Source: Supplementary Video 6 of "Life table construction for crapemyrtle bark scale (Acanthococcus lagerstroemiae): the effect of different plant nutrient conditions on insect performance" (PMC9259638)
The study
The authors rear crapemyrtle bark scale, a sap-feeding scale insect, on rooted Lagerstroemia cuttings in small dishes with different nutrient levels. They follow individuals daily under a stereomicroscope to record developmental stages, survival, mating and egg laying.

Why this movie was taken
It belongs to the basic description of the life history, in the part on mating behaviour. It shows an adult male (the winged insect) with an adult female (wingless, with wax secretion, usually sessile). It is a single-panel, colour, close-up view in ordinary light, with no fluorescent marker or stain. The nutrient treatment, and whether this pair came from the rearing dishes, are not stated. The camera used for the video, the frame interval, the real duration and the scale are not given; no clock or scale bar is visible in the frames supplied. Many frames in the file are repeats.

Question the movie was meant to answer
How do the adult male and the female behave towards each other, and how are their bodies positioned over time?

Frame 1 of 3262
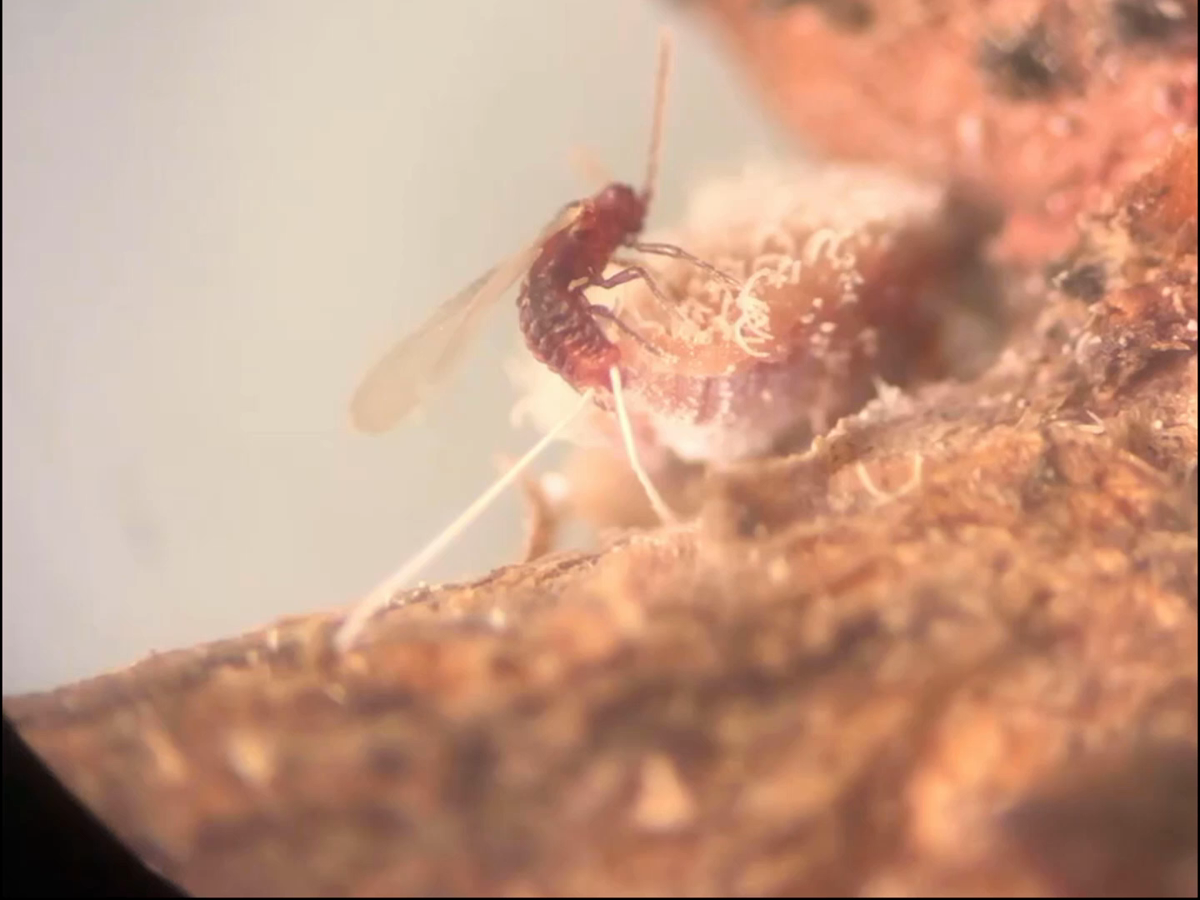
A winged male crapemyrtle bark scale is mounted on one end of a wingless female, in a posture that suggests copulation is under way or being attempted. His legs reach onto her waxy back while his abdomen curls down and forward, bringing its tip against the margin of her body. That end is probably her rear, where the genital opening lies, but the genital contact itself is hidden, so insemination cannot be confirmed.

The female may be contributing too. That end of her body is held clear of the bark, so its pleated lower side shows beneath the wax-bearing back. In a mealybug, a related scale insect, a consenting female raises her abdomen to accept mating (PMC6780847); this looks similar, although a female settled on uneven bark could sit this way without responding to him.

The sexes divide the work of reproduction. In this species the adult male has no mouthparts, while the female keeps a nymph-like body (PMC5198226), feeds on sap through her stylets and invests it in eggs. Related species attract males with a pheromone, which may apply here. Her cuticular glands have extruded the curled wax filaments on her back, but she is not yet sealed in the felted sac that encloses an egg-laying female.

His wings trail behind him, and his two long wax tail filaments splay down to the bark. The movie tests whether he holds this position, and whether she stays still or moves with him.

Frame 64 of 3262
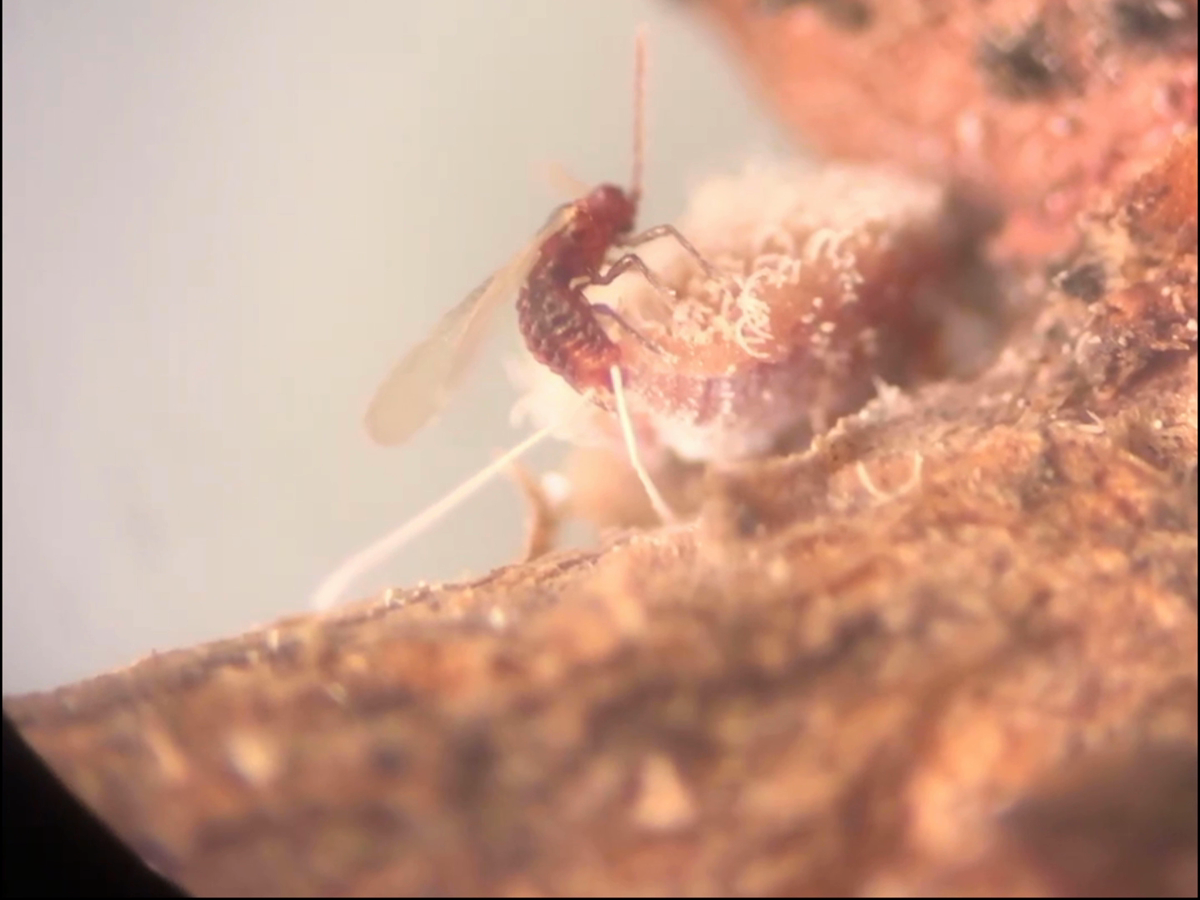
The male keeps his abdominal tip anchored against the female's margin while he adjusts the front of his body, which fits sustained coupling or continued attempts to couple better than a brief touch. His front and middle legs go from reaching out to more sharply bent, with the knees raised over her wax, while the hind leg stays braced near the contact point. His head and thorax rock back slightly and the visible antenna swings more upright. He is probably shifting his grip and weight around a fixed rear.

One tail filament swings away from its partner, late in the interval, while the other stays in place. The filaments are secreted wax without muscle, so this movement is passive. It may reflect a small twist of his hidden abdominal tip, though the filament slipping on the bark could also explain it.

The female shows no visible movement, so the adjustment so far is all his. Sperm transfer cannot be seen.

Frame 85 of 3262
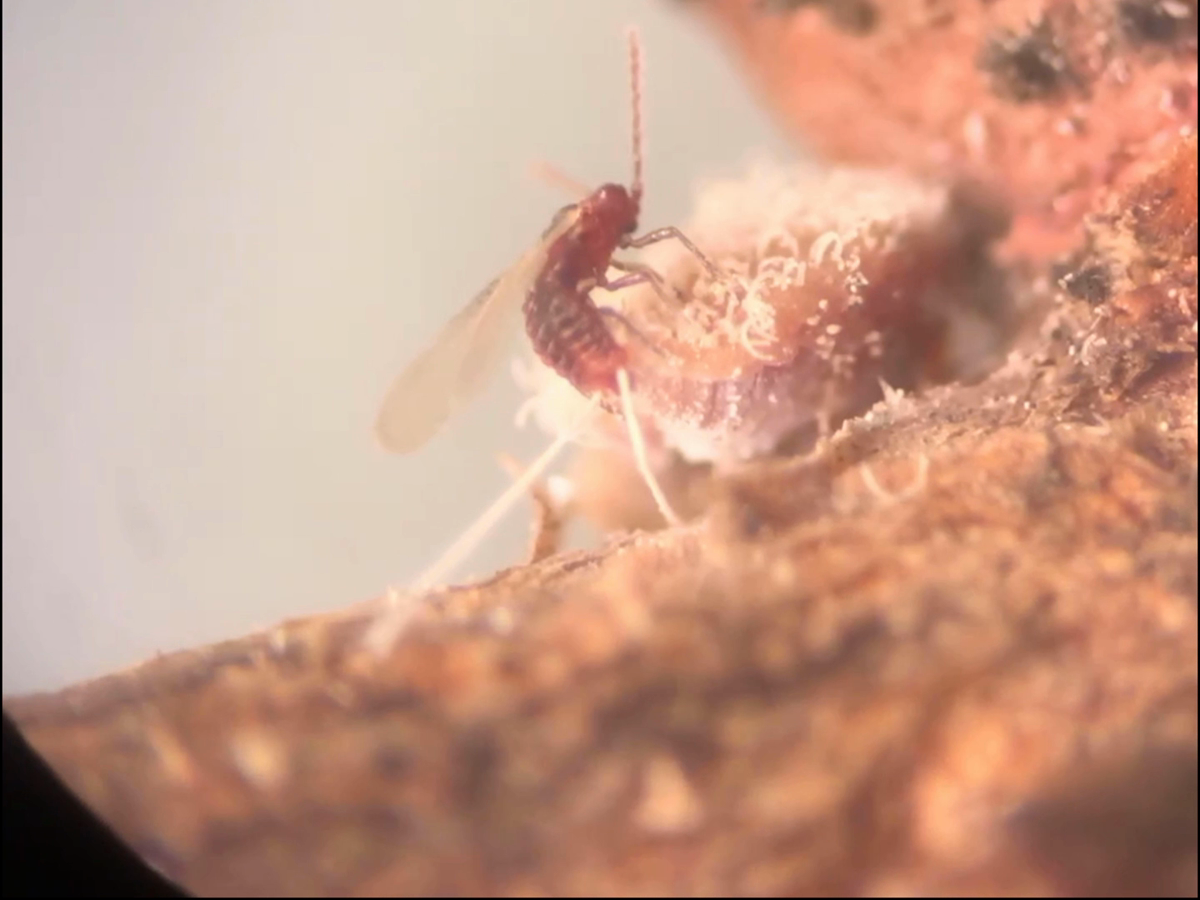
The pair stays together through a quiet spell. The male's abdominal tip remains tucked against the female's margin and his front and middle legs keep essentially the same bent hold on her wax, so he is probably maintaining a settled hold rather than searching for a new one. Staying still would help keep any genital contact, but that contact is still hidden.

The one clear change is in his far-reaching tail filament, which swings part of the way back toward its partner late in the interval. Its return slightly favours a small rotation of his rear over a simple one-way slip along the bark, though a release of tension in the wax could do the same. His second antenna shows behind his head, so the two are widely spread and neither is seen tapping her.

The female again makes no visible movement. Blurring of her wax midway is refocusing, not a response to him.

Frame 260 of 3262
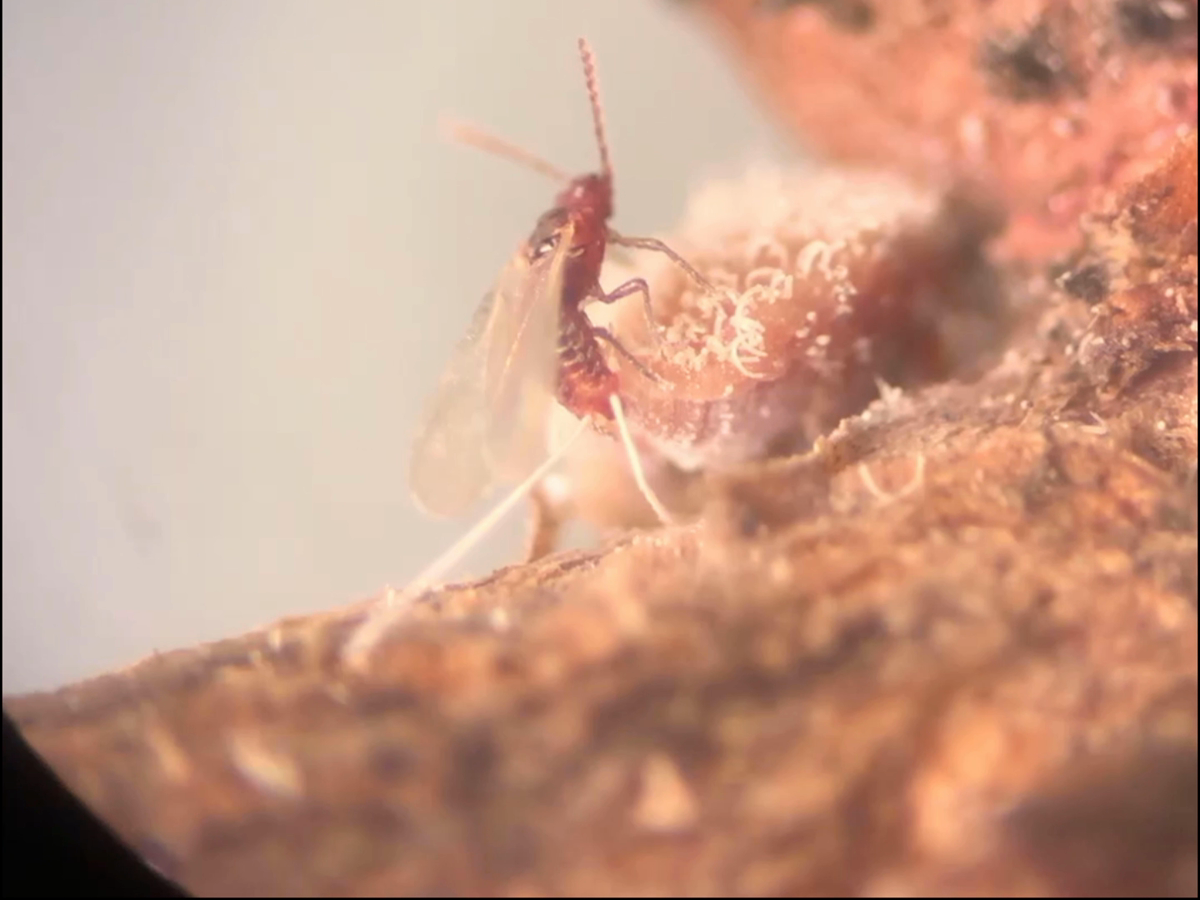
The female now moves: her raised rear drops a little and shifts outward, and the male riding on it goes with her. In one quick step about a quarter of the way through the interval, her wax curls and his body shift together while the bark stays put, and a slower, smaller descent follows. His abdominal tip ends lower by roughly half the width of his head, about as far as a simple tilt of her body would carry it, so it need not have slid along her margin. She may be relaxing or adjusting a raised abdomen, or his pull and weight may be tipping her; the movement alone does not separate these.

He also re-poses. His curved body straightens until nearly upright in a gradual turn that brings his back, wing bases and both forewings into view. In scale insects generally, the female's genital opening lies on her underside near the rear, so straightening against a lowering rear could help his penial sheath stay aligned, but insertion remains hidden.

His front legs keep reaching onto her wax, while the middle leg bends more sharply and the hind leg braces near the contact. His far tail filament swings outward, then back; with the shift of his rear, that strengthens the case for passive movement. She shows no withdrawal from him.

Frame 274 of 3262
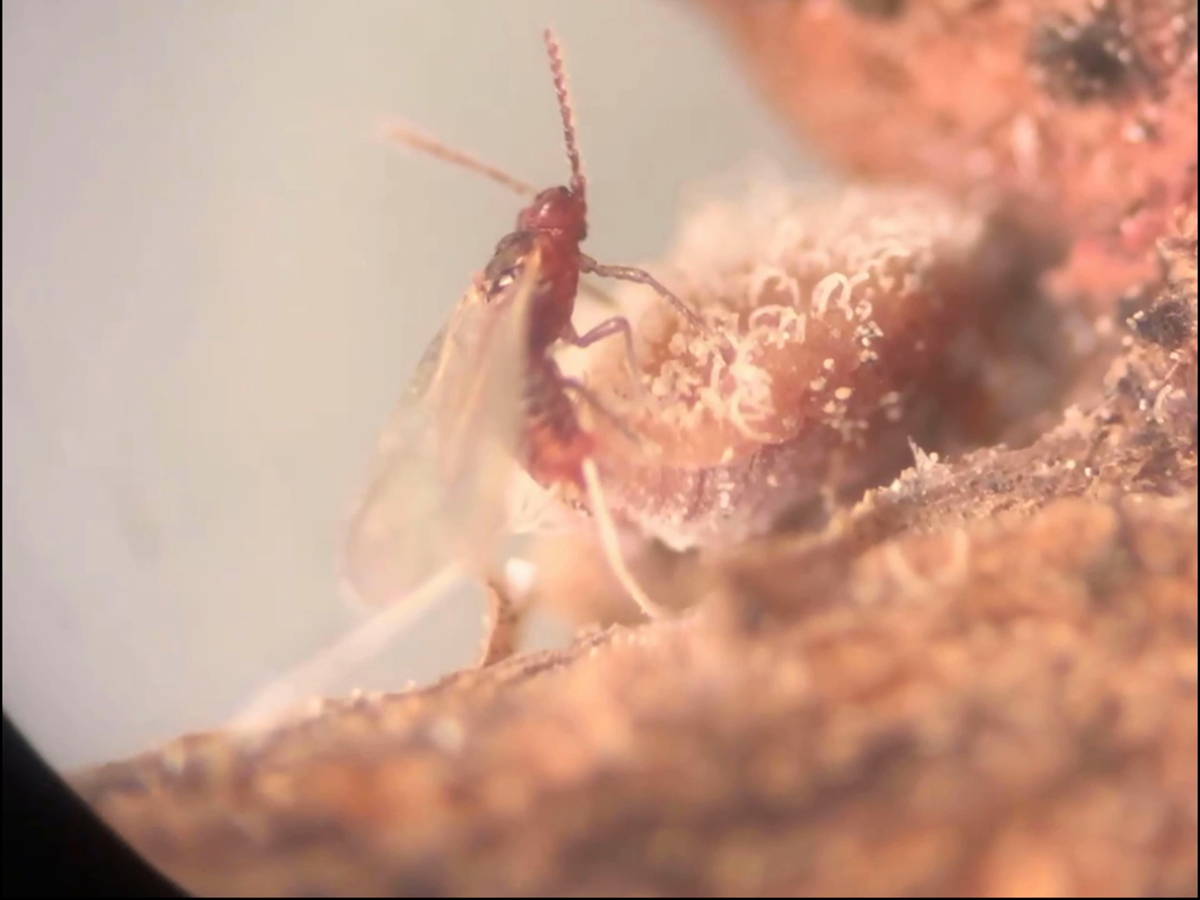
The pair settles back into a quiet hold after the male's turn. He keeps the nearly upright posture, with his abdominal tip low against the female's margin, his front legs reaching onto her wax, his middle leg bent and his antennae spread. The magnification increases, so the apparent growth and displacement of both insects are not their own movement. A hold that persists after re-posing fits sustained coupling, although the genital contact and any sperm transfer stay hidden.

His far-reaching tail filament lies at a shallower angle, further from its partner, while his body and wings keep their pose. This weakens my earlier link between its swings and whole-body turning. A small twist of the abdominal tip or slipping on the bark is possible, but the filament also blurs, so a change of viewpoint cannot be excluded.

The female still makes no visible response. Her pleated side is now in sharper focus, and its cuticle is still uncovered by a felted sac.

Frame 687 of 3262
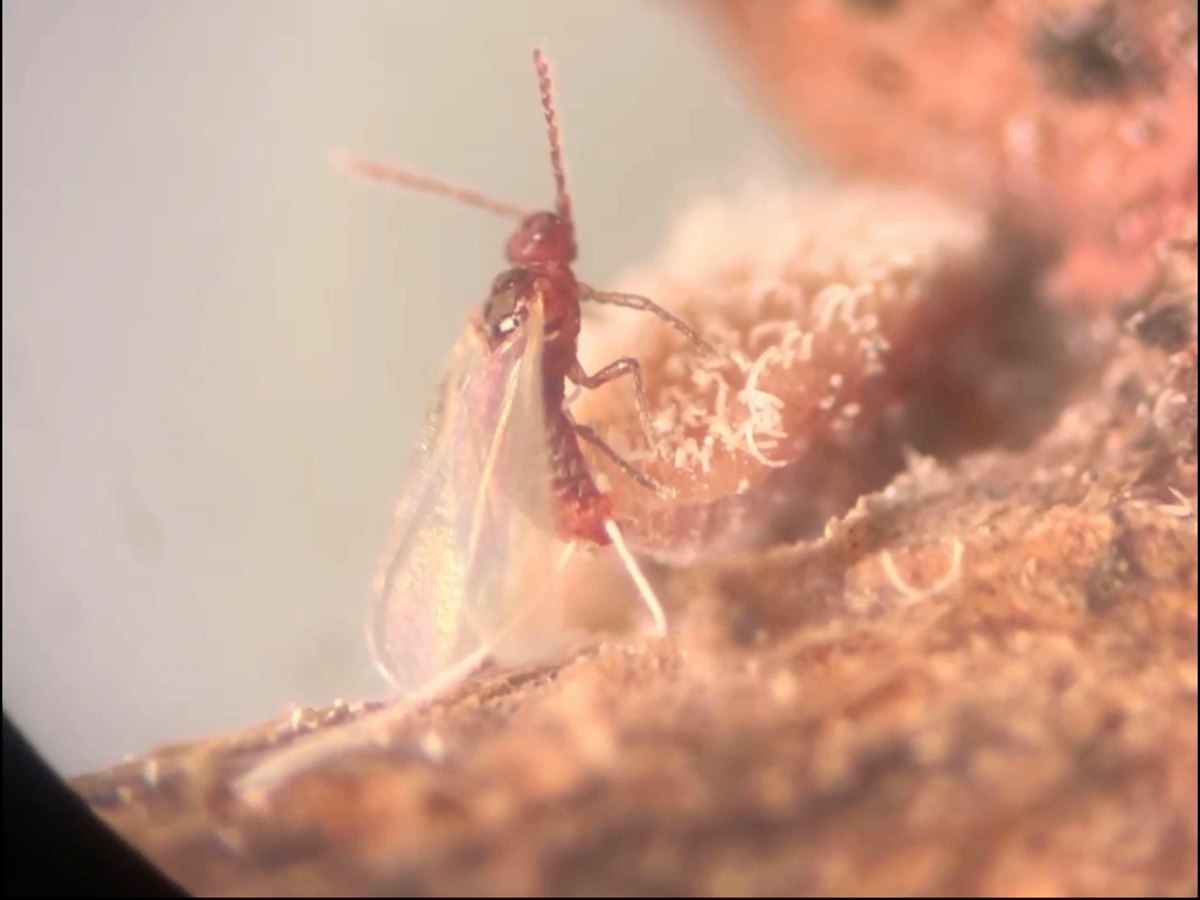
The female lowers her rear through much of this interval, carrying the male down with it. Once the view settles, the bark in front of her and beside her stays put while her wax curls sink slowly, most where he is attached and less toward her other end, as expected if her body tilts about that far end. Her pleated lower side goes down behind the bark ridge, so the movement is hers and not a change of viewpoint. It is steady at first, with one small faster step, then slows almost to a stop. A raised abdomen gradually relaxing would do this; being tipped by his weight is the main alternative.

The male keeps his hold throughout. His front and middle legs keep the same bends, his hind leg reaches her margin and his antennae stay spread, so he rides rather than re-grips. His abdominal tip descends by about the width of his head, mostly because she carries it, and his far tail filament comes to lie along the bark as its base sinks.

His blunt tip is clearer, beside her margin, yet no penial sheath can be seen entering her. My earlier description of the tip as anchored was too firm: it stays close and moves with her, which fits coupling, but coupling is inferred. She does not pull away from him.

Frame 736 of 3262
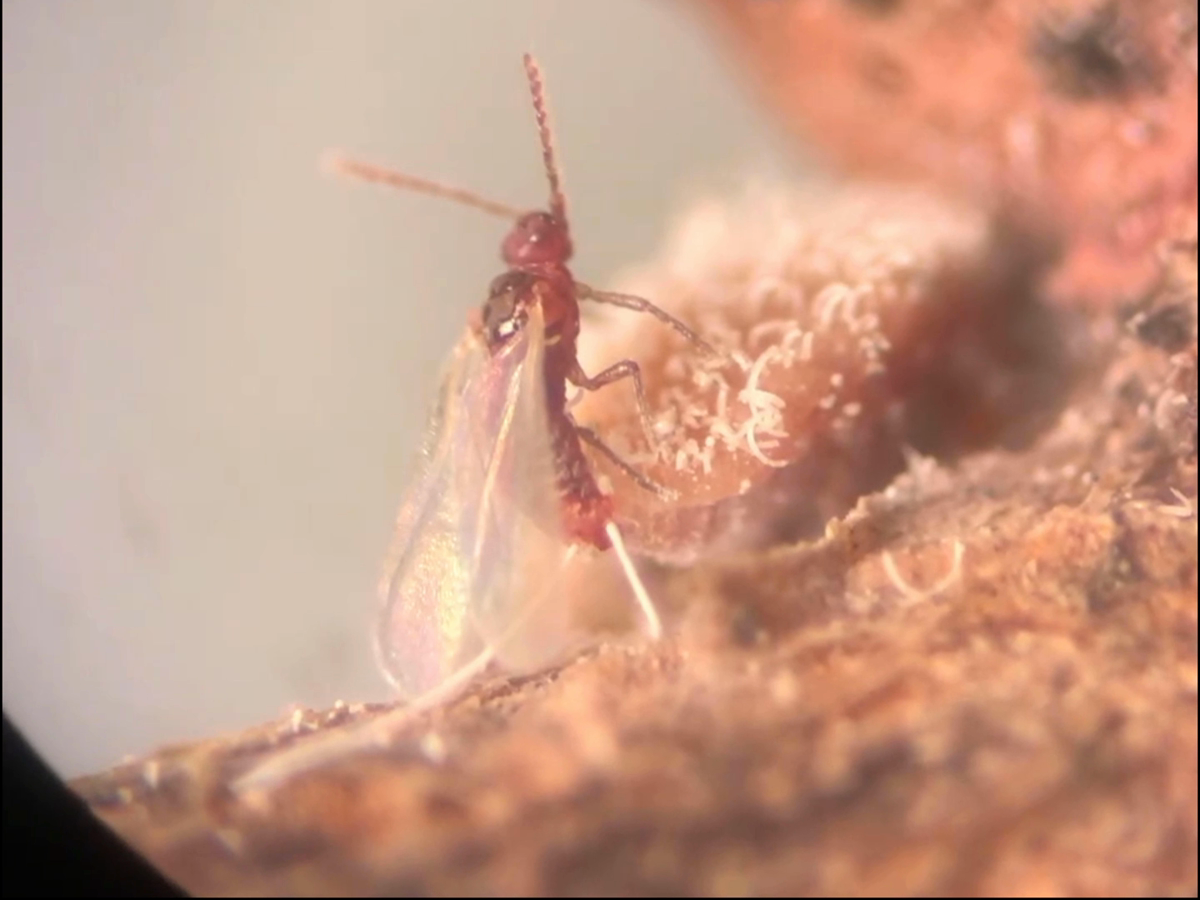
The female has all but stopped sinking, and the male makes only a very slight rock against her while holding his grip. His upright antenna tilts back away from her and his head and wing bases settle a trace lower, while the base of his tail shifts slightly toward her margin. The bark and her wax curls stay put, so this is his own movement. His feet keep their places and his legs their bends, so he seems to tilt about his braced thorax and legs.

Leaning back while bringing the tip inward would help press or align his genitalia against her, but the shift is far smaller than the descent just before it, is unrepeated and could be mere balance, so I would not call it a thrust. His nearer tail filament moves slightly at its base as the tip moves, as expected of wax carried passively; the other stays along the bark.

She shows no further visible movement, and insertion remains hidden.

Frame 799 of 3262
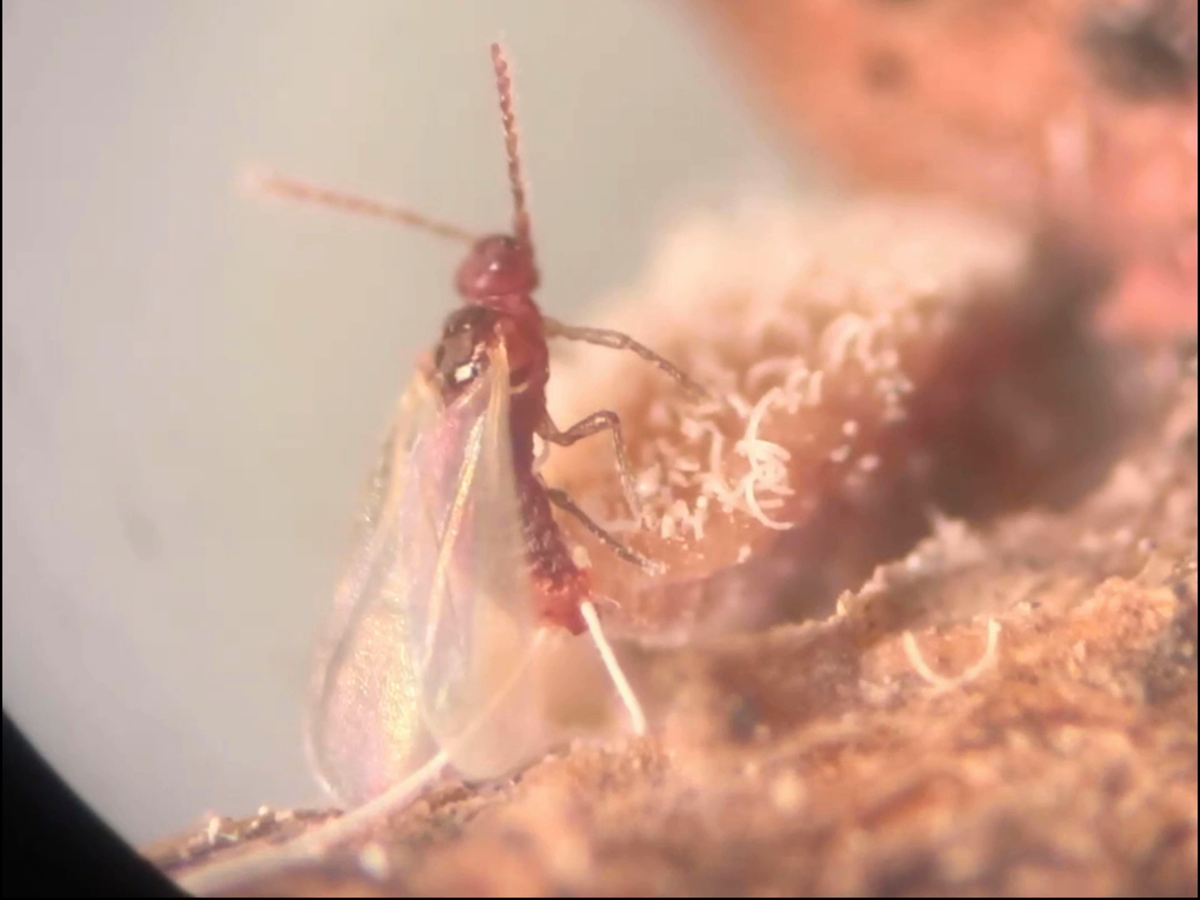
The pair stays in the same hold, and the male keeps his slight backward lean without returning from it or repeating it. His tilt, leg bends and the place of his abdominal tip beside the female's margin hold once the increase in magnification is allowed for. A maintained lean fits a settled bracing posture, probably keeping his genitalia aligned with her, better than rhythmic thrusting, although focus leaves the pair midway and could hide small movements. Whether he has inserted, and whether sperm is passing, stays hidden.

That same focal shift sharpens his long tail filament together with the foreground bark, which supports its resting on or close to the bark, as I suspected. This makes friction or slipping more plausible for its earlier swings. His wings stay trailing, and she again shows no visible response.

